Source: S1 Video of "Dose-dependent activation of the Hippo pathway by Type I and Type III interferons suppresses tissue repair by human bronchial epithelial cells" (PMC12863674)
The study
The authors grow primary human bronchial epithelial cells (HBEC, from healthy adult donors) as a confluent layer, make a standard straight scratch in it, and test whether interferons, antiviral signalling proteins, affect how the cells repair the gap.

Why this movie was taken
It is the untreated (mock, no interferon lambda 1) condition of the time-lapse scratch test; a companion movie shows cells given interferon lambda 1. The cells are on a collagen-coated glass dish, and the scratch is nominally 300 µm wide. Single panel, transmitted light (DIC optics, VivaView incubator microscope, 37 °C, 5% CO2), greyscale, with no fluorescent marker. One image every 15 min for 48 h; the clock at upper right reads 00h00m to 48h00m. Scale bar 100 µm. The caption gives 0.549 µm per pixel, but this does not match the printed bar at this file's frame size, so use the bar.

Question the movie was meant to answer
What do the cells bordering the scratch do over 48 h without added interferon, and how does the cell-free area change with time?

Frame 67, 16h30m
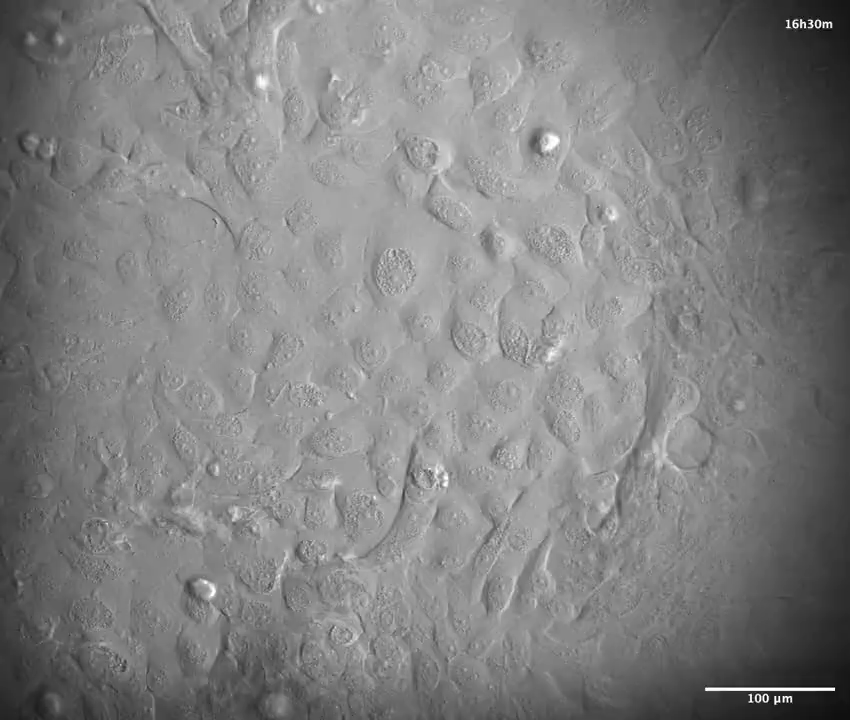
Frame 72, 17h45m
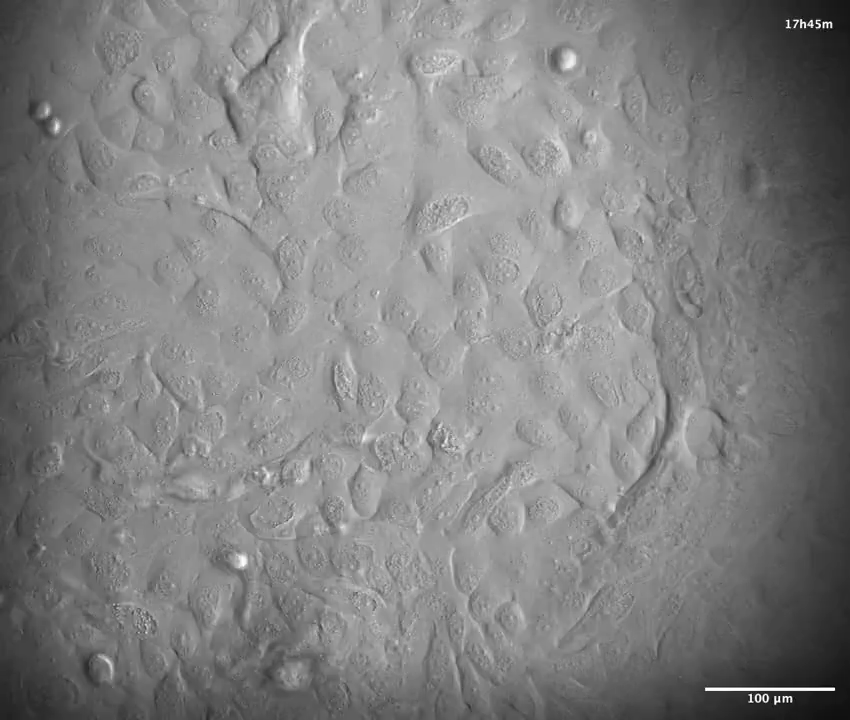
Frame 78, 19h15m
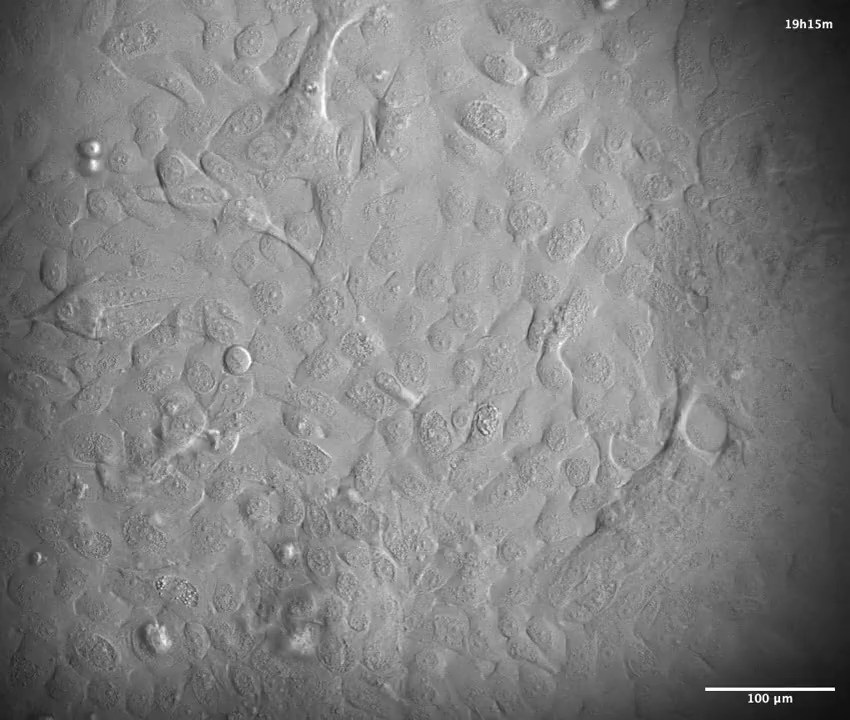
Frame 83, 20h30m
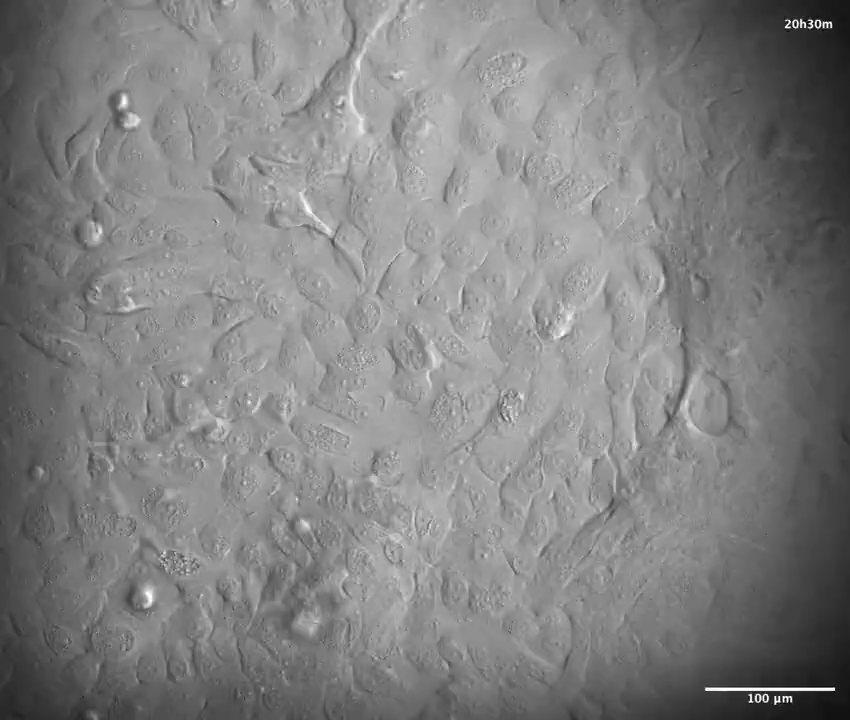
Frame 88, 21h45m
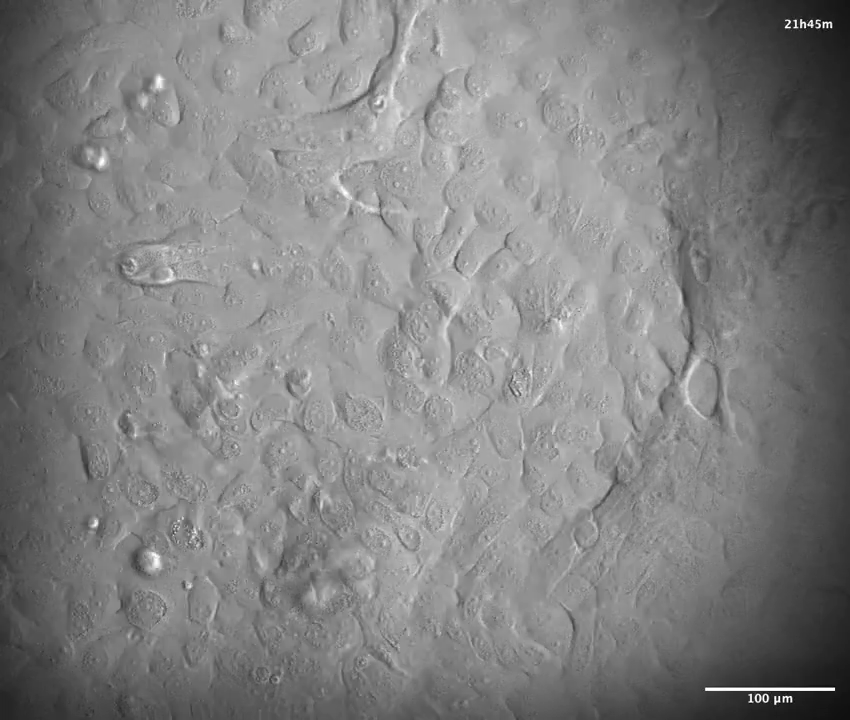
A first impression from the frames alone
After closure the sheet streams along the former wound axis for about ten hours. Seen: after the gap closes at about 15h30m, cells keep shifting together toward the upper right at roughly 15 µm/h, then slow. The gap also ran from lower left to upper right, so this flow lies largely along the wound rather than across it as during closure. The right-hand ring and band barely move meanwhile, which argues against simple stage drift. Known: wounding can unjam epithelial layers, and cells can follow grooves or aligned matrix. Inference: the scratch may leave a lasting directional cue, such as aligned collagen or stored polarity. Alternatively, cells may be drawn toward a part of the scratch still open outside the field.

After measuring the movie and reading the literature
Healed airway-cell sheet keeps streaming along the scratch
In one untreated dish, airway cells that had just filled a scratch kept gliding together lengthwise along it for about another day, a movement that began at one end of the view before the gap was filled.

What cannot be settled comes first. The scratch outside this field was not filmed, there is no second untreated movie, and no unwounded or barrier-removal control. The cause of the movement is therefore untested, and the finding rests on one closing wound (1 of 1).

What is seen is clear. Untreated bronchial cells fill the visible scratch by about 15.5 h and then go on moving together along it. Between 15.5 and 25 h all 149 measured windows left of the right-hand band move up the scratch axis, 137 of them faster than 10 µm/h; in the wound strip, 92 of 103 lie within 30° of the axis. Mean speed is 22 µm/h at 60°, against a scratch near 58°. Earlier motion was across the gap. The flow fades and ends near 40 h. Substrate marks under the cells stay within one pixel throughout, so the stage did not drift.

The first reader's account needs changing. The flow is faster and lasts longer than stated, and it does not follow closure: at 12 h the upper-right half already streams while bare substrate remains at the top, and the lower-left half joins two to four hours later. Alignment is weaker on the left flank, 24 of 50 windows.

The lower-left corner is informative. Next to its own bare patch it first moves left and down, then reverses when that patch is gone. This favours cells moving into whatever open ground is nearest, with the last open ground lying toward the upper right. Against this, flow outlasts the paper's average closure time, slowing is nearly simultaneous everywhere, and the interferon movie shows no ordered onset. I put this reading at about 45%.

A lasting cue left by the scratch has partial support. Rows of marks run along the scratch in both movies, and the interferon left flank streams along them (51 of 66 windows). But the right flank does not (3 of 24), early gap cells show no axial bias, local rows do not predict local flow, and the corner reversed on unchanged marks. Spontaneous streaming of a confluent layer also remains open.

The paper plots wound area and undirected distance; I found no flow direction or post-closure movement in the scratch panels opened. The nearest work is long-range streaming in unwounded keratinocyte sheets (PMC6131553). What remains new is such a flow along a filled scratch in primary bronchial cells, in a single field. For users of the assay, an area curve stops at closure and misses this movement.

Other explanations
1. Lasting cue from the scratch, such as scored collagen, grooves or stored polarity (about 20%). For: rows of marks run along the scratch in 2 of 2 movies (57° and -64°), and streaming lies within about 15° of them in mock and on one IFN flank. Against: at 4-12 h moving windows in the gap show no axial bias (S -0.09 to 0.01; 100-471 vectors per 2 h). Local rows (33-76°) do not predict local flow (50-66°), although 1 of 4 patches was not distinguishable from random and 1 only just. The IFN right flank does not align (3 of 24). The lower-left corner reversed direction on the same marks. Rows parallel the wound edges, so cue and geometry cannot be separated.

2. Spontaneous streaming of a confluent layer, aligned by chance or confinement (about 25%). For: unwounded keratinocyte sheets stream over millimetres at similar speed (PMC6131553); long duration and simultaneous slowing fit. Against: staggered onset from one end in this field. Two fields cannot exclude chance alignment.

3. Contraction or delamination outside the field dragging the sheet (about 10%). For: thick mounds and a tightening band form within the field. Against: no source seen, and the obvious mounds and band follow flow onset.

4. Stage drift or tracking error: excluded by fixed substrate marks and the shift control.

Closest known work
Nearest opened: PMC6131553 (passages): keratinocyte sheets restimulated with serum stream over millimetres without a wound, average peak 37 µm/h at 8-16 h. Same: transient long-range epithelial flow of similar speed. Differs: no scratch, so no wound axis.

PMC4109844 (passages): motion spreads backward from the wound front in tumour and epithelial assays. Same: backward spread. Differs: studied toward the edge; most analysis stops at first contact; post-closure is named as Phase 3 for coordination over long trajectories.

PMC9276766 (passages): a middle tissue is squeezed out between two colliding tissues. Differs: three patterned tissues, narrow stream.

PMC9120158 (passages): grooves give antiparallel endothelial streams. Differs: two-way, endothelial.

PMC7542457 (passages): compressed differentiated bronchial layers form migratory packs. Differs: no scratch.

Left as new: day-long one-way flow along a filled scratch in primary bronchial cells, seen in 1 of 1 closing wound. My searches returned no paper describing it; absence there is weak evidence.

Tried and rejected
Stage drift: rejected. Full-resolution flow timed out, redone at half resolution. Axial bias of cells in the open gap: none at 4-12 h; the 2-4 h value rests on 11 vectors and is not used. Local mark rows versus local flow: no match, weak statistics. Shapes of single marks: no sharp axis. Onset as a pure step: fits worse than a line, with only 8 bins. Ordered onset in the IFN movie: not found. Chained ring track disagreed with the images before 21.5 h and was dropped. Right-edge axis fit (74°) distorted by debris and lone cells.

